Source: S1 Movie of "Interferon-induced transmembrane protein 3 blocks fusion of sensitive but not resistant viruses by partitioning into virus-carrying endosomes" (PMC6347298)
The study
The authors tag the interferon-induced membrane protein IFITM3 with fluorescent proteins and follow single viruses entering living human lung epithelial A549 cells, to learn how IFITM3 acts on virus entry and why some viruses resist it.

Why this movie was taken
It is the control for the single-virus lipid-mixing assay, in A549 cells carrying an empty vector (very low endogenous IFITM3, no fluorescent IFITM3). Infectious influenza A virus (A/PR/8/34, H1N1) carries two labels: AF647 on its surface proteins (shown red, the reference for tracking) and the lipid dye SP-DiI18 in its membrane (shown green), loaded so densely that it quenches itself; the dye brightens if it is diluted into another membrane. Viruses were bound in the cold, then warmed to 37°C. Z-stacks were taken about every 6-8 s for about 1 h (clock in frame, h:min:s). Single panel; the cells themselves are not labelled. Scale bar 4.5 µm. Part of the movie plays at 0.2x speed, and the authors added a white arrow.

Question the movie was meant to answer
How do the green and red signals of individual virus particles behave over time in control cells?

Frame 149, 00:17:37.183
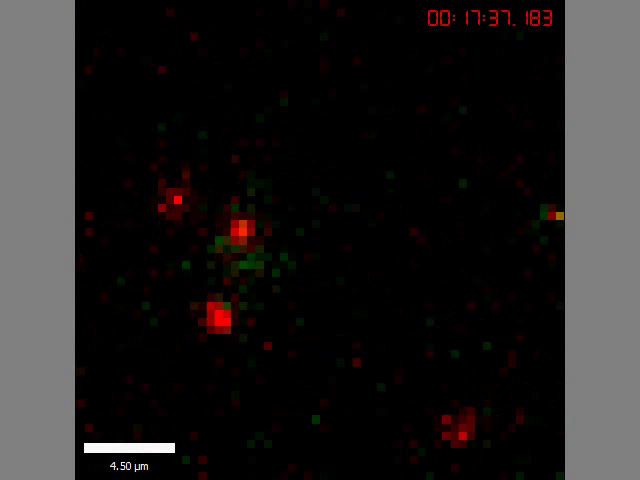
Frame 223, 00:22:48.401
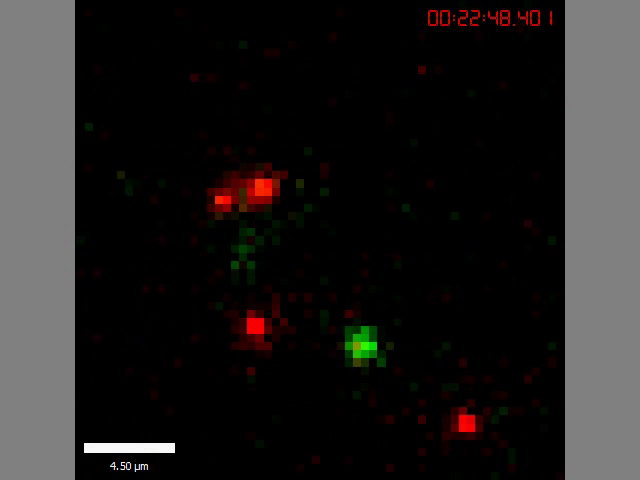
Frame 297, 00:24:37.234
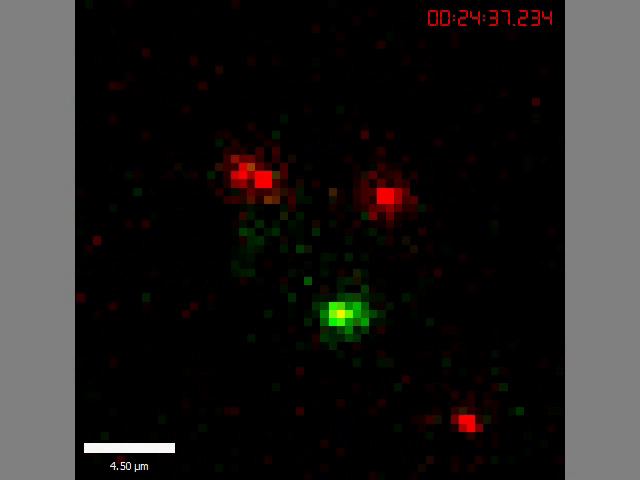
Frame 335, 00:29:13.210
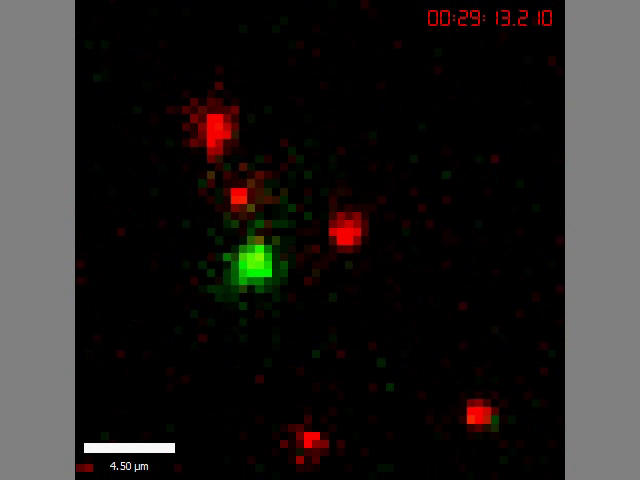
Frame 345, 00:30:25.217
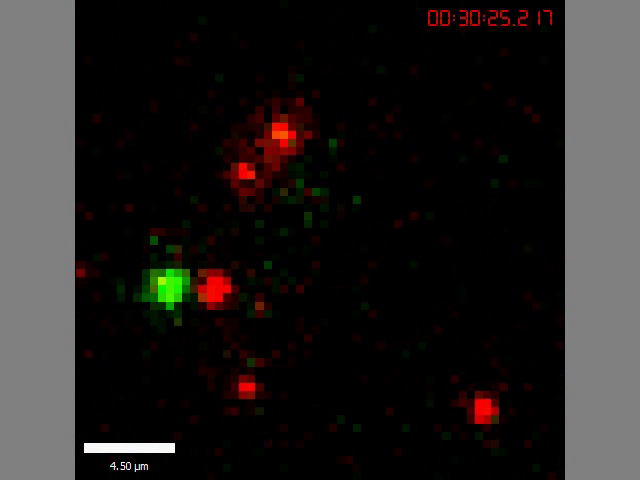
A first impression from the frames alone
Dequenching in two phases: a slow rise over many minutes, then a steep rise within about four. The frames show a dim two-label spot gaining DiI about two- to fourfold by 15-17 min while staying point-like. From about 22:12 it brightens steeply and widens, reaching a plateau near 26 min. From established knowledge, a freely open lipid connection between a ~100 nm virus and an endosome should exchange dye in seconds or less. Inference: lipid flow was first restricted, perhaps by a haemagglutinin ring around a hemifusion site, or by a first merger with a small internal vesicle. A second step then gave access to much more membrane, either by widening of the connection or by back-fusion of that vesicle with the limiting membrane. A second virus mixing lipids in the same compartment could also explain the steep phase.

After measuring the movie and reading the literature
Virus dye brightens slowly before its fast rise
In one flu virus in one control cell, the membrane dye brightened gradually for about eight minutes before the steep rise the authors plotted; they report two-speed brightening for another virus in an IFITM3-expressing cell and offer a similar explanation, so cause and generality here are untested.

The tests that would decide the mechanism cannot be run: this movie has no marker for viral content, acidity or the endosome, no fusion-blocked control, and no raw z-stacks. What follows concerns one virus in one control cell.

A flu virus loaded with self-quenched dye should brighten when the dye spreads into another membrane. After removing replayed frames, I followed the virus on its native pixels. Its dye read about 160-170 display units before it met the green patch and 234 just after leaving. It then climbed to about 1,300 by 22 min and 4,700 by 25-26 min. Over 14-22 min the protein label stayed level and equally sharp, so focus or a second labelled virus is unlikely.

Two rates are favoured but not proven. With log errors a slow-then-steep model clearly beats one logistic, with a break near 21 min. With linear errors they tie. Other evidence is also unhelpful: between 18 and 22 min the dye-to-protein ratio alone is not significant, the red signal rose there, and about half of the slow fold-gain falls around 14 min. The published trace looks almost flat from 20 to 22 min before turning sharply upward.

The claimed widening fails. Red viruses of equal displayed brightness are just as wide, and simulated spots of fixed size broaden through clipping.

The only other dye movie, in an IFITM3 cell, also rises slowly and then faster, but the authors' unclipped trace of that event is well fitted by one sigmoid with a small early creep. It is a weak repeat.

The source paper plots this event only from 20 min, so the earlier gain is already in its baseline; my plateau-to-20-min ratio agrees with its 4.6. For a different virus in an IFITM3-positive compartment it does describe biphasic dequenching, and suggests pore closure or a restrictive hemifusion structure becoming a pore. The group's 2014 paper found minutes-long dequenching typical and discussed restricted lipid flow, internal vesicles and back-fusion. Both mechanisms the reader proposed are therefore in print, and the premise that mixing should take seconds does not hold for this assay.

My reading, at about 50%, is limited lipid mixing first and access to more membrane later. What remains new is small: one unplotted early gain in a cell without added IFITM3. Raw vector-cell traces from before the plotted start would show whether it is common.

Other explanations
1. One smooth accelerating lipid-mixing event (about 30%). For: linear BIC tie; the S3 raw trace fits one sigmoid. Against: log-error BIC difference 23 and bootstrap.
2. Early gain not lipid mixing: patch material carried along, dye leaking or unquenching in an endosome (about 15%). For: about 8 min at the patch; no HA block. Against: 234 on leaving against ~160-170 before, then a rise away from the patch.
3. Focus or patch overlap (about 5% for the whole rise). For: red rose in 18.2-21.9 min, where DiI/AF647 is not significant. Against: over 14.2-21.9 min red and its width are flat and the ratio rises, rho 0.78.
4. Display clipping: certain for exact folds, about 10% for the early gain itself. Against: a simulated late logistic stayed flat to 20 min. My plateau is about 4.3-5.1 times the 20-21.6 min level, against the published 4.6. Below the 20 min level there is no raw trace to check.
5. A second labelled virus joining (under 5%): no step in red; nearest other red peak first came to 2.9 um at 23.0 min, after onset. A DiI-only particle is not excluded.
6. Identity swap at the edge (about 5%): DiI and red match before and after; other bright free green spots 0.2 per frame.

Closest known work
Nearest: PMC6347298 itself (opened): biphasic dequenching and the restrictive-hemifusion reading, 1 example in an IFITM3+ compartment. Left as new: an early, unplotted gain in 1 vector-cell event.
PMC3974867 (opened in passages; same group, 2014): minutes-long DiD dequenching in control and IFITM3 cells, lipid mixing blocked by anti-HA; restricted lipid diffusion, or several rounds of fusion with internal vesicles, proposed, with back-fusion as a possible pathway. The passages read show no two-rate trace.
PMC13098200 (opened in passages): tomography of virus contacts with limiting and internal membranes; back-fusion as productive entry called controversial; no dequenching kinetics in the passages read.
Titles and openings only: PMC8445322, PMC2592694, PMC3764215, PMC3578201.

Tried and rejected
Widening as dye spreading over an endosome: equally bright red spots and fixed-size simulations are as wide. Second labelled virus: no red gain. One step instead of a slow ramp: worse BIC. S3 as a clean repeat: weakened by the published trace. First clock reader failed, rewritten. Exact folds below the 20 min level: not trusted because of clipping. Late S3 track (after 56 min) lost, excluded. Digitising the figures in the sandbox: files not available, so figure readings are by eye.

